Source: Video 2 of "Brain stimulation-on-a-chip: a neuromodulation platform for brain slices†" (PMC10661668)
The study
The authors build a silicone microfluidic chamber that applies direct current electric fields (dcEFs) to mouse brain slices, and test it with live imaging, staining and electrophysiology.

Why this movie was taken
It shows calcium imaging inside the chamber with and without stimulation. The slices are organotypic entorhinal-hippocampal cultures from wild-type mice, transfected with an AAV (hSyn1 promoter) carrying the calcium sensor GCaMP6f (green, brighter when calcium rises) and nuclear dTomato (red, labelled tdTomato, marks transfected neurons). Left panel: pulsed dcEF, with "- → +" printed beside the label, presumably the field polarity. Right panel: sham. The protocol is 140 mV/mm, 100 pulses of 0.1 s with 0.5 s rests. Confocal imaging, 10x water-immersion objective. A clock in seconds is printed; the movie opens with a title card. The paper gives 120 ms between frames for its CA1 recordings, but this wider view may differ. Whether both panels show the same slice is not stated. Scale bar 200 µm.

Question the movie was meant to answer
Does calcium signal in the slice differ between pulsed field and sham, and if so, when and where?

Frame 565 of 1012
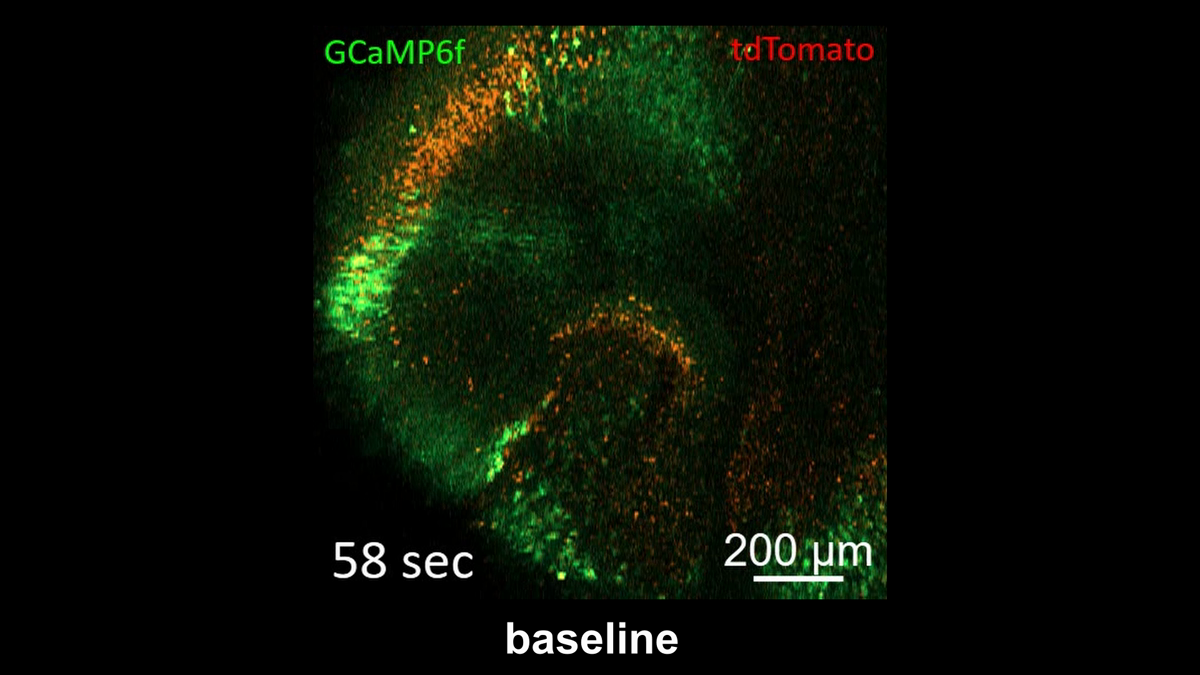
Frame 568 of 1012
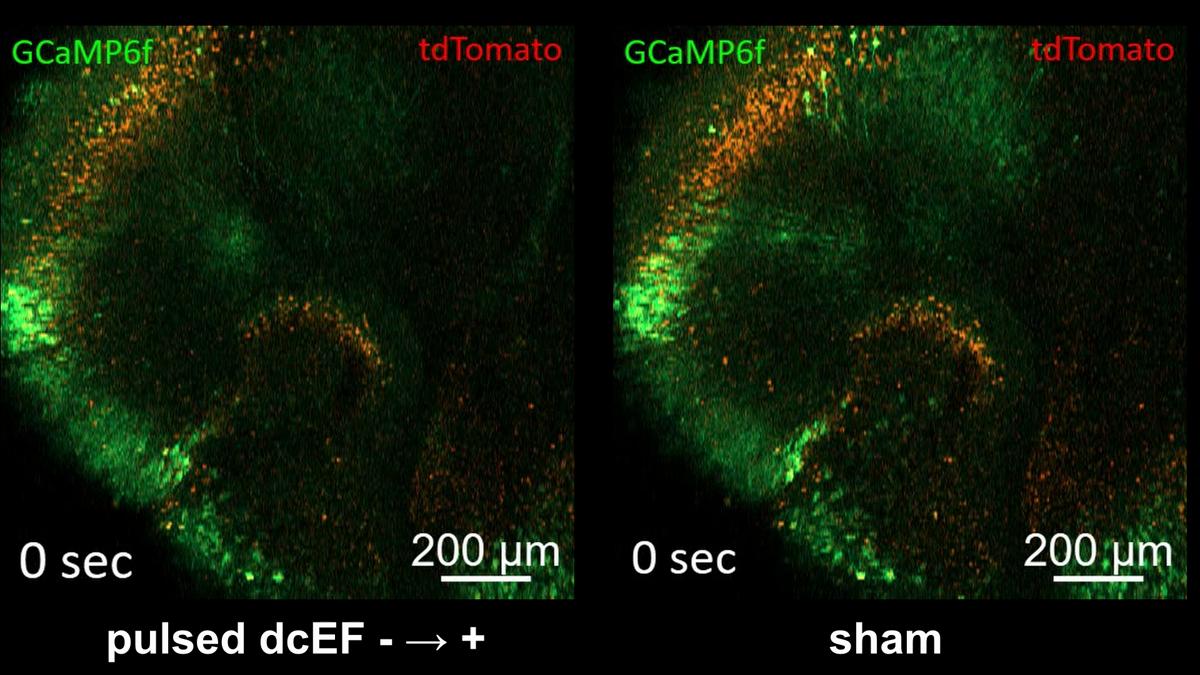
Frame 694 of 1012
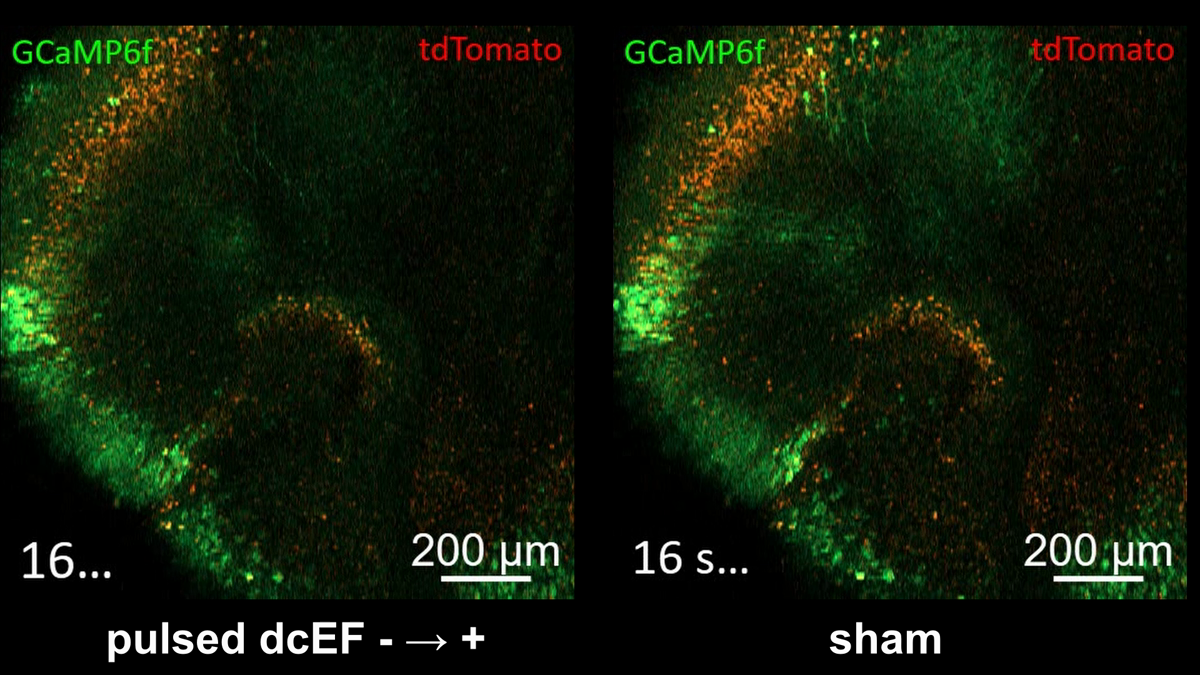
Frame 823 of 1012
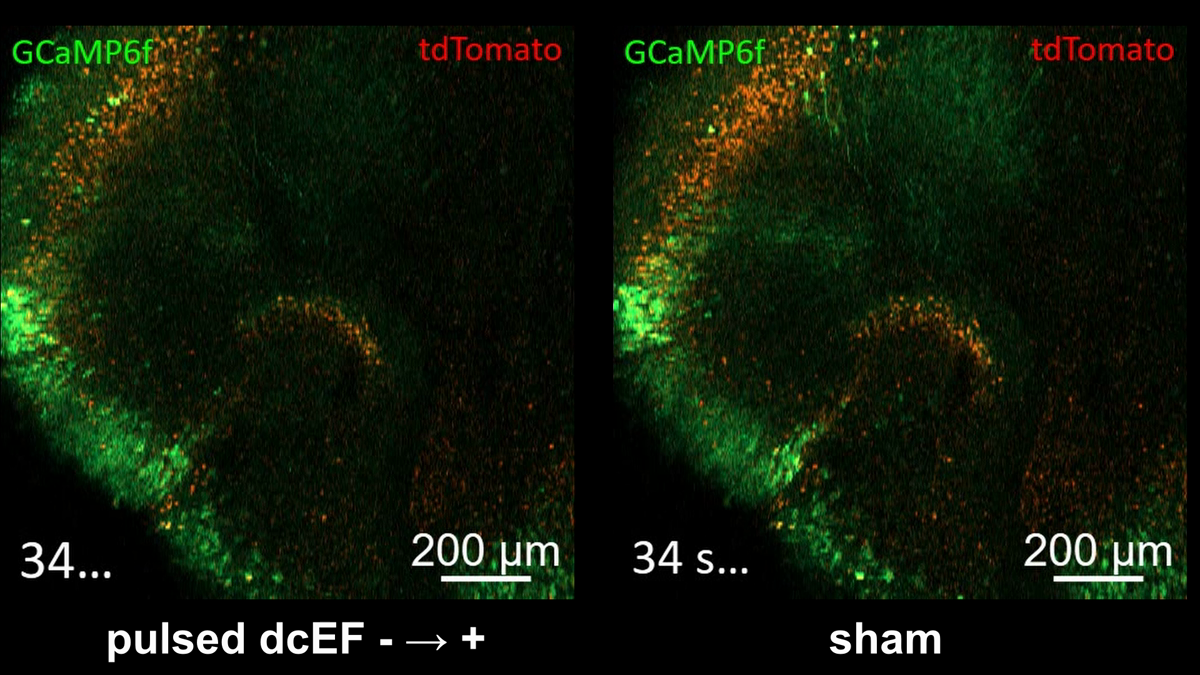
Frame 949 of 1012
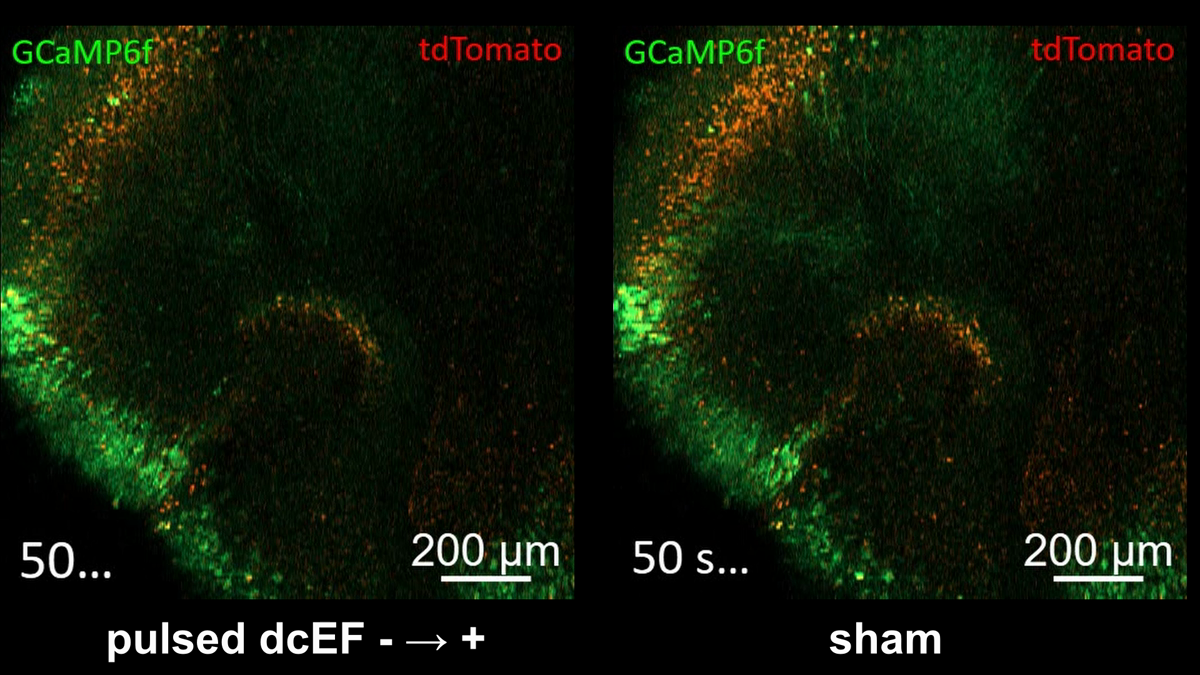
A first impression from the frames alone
Two distant neuropil compartments flash together, as if one fibre system were driven by the field. Seen: the patch (core about 100 µm) and the curved strip are both bright at about 0, 4, 8 and 32 s and both weak or absent at about 13, 20 and 27 s. The tissue between them does not light up as a travelling wave. Sham shows a steady band near the patch and no strip. Known: axons from entorhinal cortex end in the deepest dendritic layer of CA1 near the hippocampal fissure, and axon terminals polarize more than somata in uniform fields. Inferred: patch and strip may be the terminal zone and the path or origin of one projection, such as temporoammonic or perforant fibres. The field would then recruit an identifiable axon system before the somata. Identification rests on position only.

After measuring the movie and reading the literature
Distant hippocampal fibre layers flash together
In one cultured brain slice, during the recording labelled pulsed electric field, a deep patch of CA1 and a thin strip about 0.7 mm away flashed in the same images 15 times, along with other fibre-rich layers, while CA1 cell bodies hardly rose above their surroundings.

First, what could not be tested: there is one culture, no axon label, no pulse times and no blockers, so cause and fibre identity stay open. Whether axons fire before cell bodies is also untested.

The coupled flashing itself is real. A CA1 dendritic patch about 93 µm across flashes 15 times between about 4 and 46 s, and the strip about 0.7 mm away rises in all 15. Sham and baseline show none in 93 and 92 images. CA3 and the bottom-right cells, scanned in the same images, rise by 0.5% or less on average, and red is nearly flat, so lamp flicker or motion cannot explain it.

Because the confocal scans row by row, some flashes are caught starting or ending mid-image. The gradient down the patch matches that down the strip (r = 0.84-0.90) but not that of the tissue between (0.05), although part of this rests on four steep flashes (0.71 without them). Patch and strip therefore change together within a fraction of an image. A negative gradient beside CA3 is unexplained.

They are not an exclusive pair. The fissure end and dentate molecular layer join in 12 of 15, the column toward CA1 in 13 of 15. The fissure end also rose in 5 images outside the flashes. CA1 cell bodies looked active at first, but after subtracting their surroundings only 2 of 89 follow, about chance. A 10% flash would have been found in 82 of 89, a 5% flash in only 46. The events are thus mainly seen in neuropil, with weaker soma responses not excluded.

This cuts both ways. Position and weak soma signal suit entorhinal fibres (about 30%), but dendrites and axons carry the same sensor and no source cells were found. The source paper reports network events in these cultures, and its Fig. 6a 'active' inset shows a deep patch lighting with CA1, unremarked. A multi-layer network event is therefore the likeliest reading (about 50%), though here without the bright somata of that inset.

Field dependence is likely but confounded: baseline, sham and pulsed appear to be one culture imaged in that order with drifting focus. Responses do not follow each pulse in a simple way, because neighbouring images swing from bright to dark (inference from published timing).

Nearest opened paper: weak sinusoidal fields entrain calcium in CA1 distal dendrites. What is left as new is the distant strip and fissure layers sharing the same instants. Entorhinal-only sensor, pulse-marked fast imaging and blockers would decide.

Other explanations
(a) One entorhinal fibre system, patch = terminal zone, strip = path, driven by the field: about 30%. For: 15/15 coupling, sub-frame match, strip-fissure-dentate-CA1 layout fits perforant/temporoammonic territory, little soma signal. Against or missing: no tracer; all neuronal compartments carry the sensor; bottom-right cells do not follow (1/15), and no source cells are identified; the lower fissure end sometimes rises alone.
(b) Independent direct response of each site to each pulse: about 10%. Against: with the published 0.6 s cycle and 0.633 s images, equal responses to every pulse would shift phase slowly (beat about 11 s), but neighbouring images swing from bright to dark. A response skipping pulses remains possible; the phase tests at 0.6 and 1.2 s were below the null 95% level and uninformative.
(c) Focus/order effect: about 7% as sole reason for absence in sham. Baseline, sham and pulsed register as one culture with progressive drift (sham late-pulsed early r = 0.93; baseline late-sham early 0.84), so order, depth and bleaching differ. Against: sham ends in nearly the plane where pulsed begins.
(d) Lamp, pickup, motion or display artefact: under 3%. CA3, bottom-right cells and empty corner, in the same images, do not flash. The negative gradient of the CA3-side box is unexplained.

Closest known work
Nearest: PMC4374834 (opened, passages): weak 1-4 Hz sinusoidal fields entrain calcium transients in CA1 distal apical dendrites of acute rat slices; transients survive CNQX/APV and are abolished by TTX. Same: electric field and distal CA1 calcium. Left as new: a second site about 0.7 mm away plus fissure/dentate layers flashing in the same images, in culture, with strong pulses.
PMC10661668 (opened): source; network events and CA1 spikes, an unremarked deep patch in Fig. 6a, no strip.
PMC7069380 (opened, passages): GCaMP6s slices with entorhinal axons labelled in lacunosum-moleculare and dentate, drug-induced synchrony between regions; no field.
PMC10706473 (opened, passages): DC fields act on axon terminals; cortex, patch clamp.
PMC11888255 (opened, passages): same virus and culture type, magnetic stimulation, dentate cells hours later.

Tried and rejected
My earlier claim that a minority of CA1 somata flash: rejected. It came from unsubtracted spots (47 of 92) and fell to 2 of 89 after ring subtraction, with injected flashes as positive control. Mean of all CA1 spots minus ring: r = 0.16, null maximum 0.25. Flicker, motion, saturation and shared-row artefact. Travelling wave: no whole-image lag. Pulse phase-locking: uninformative. First baseline map contaminated by title card, redone. Static strip in sham: none seen.

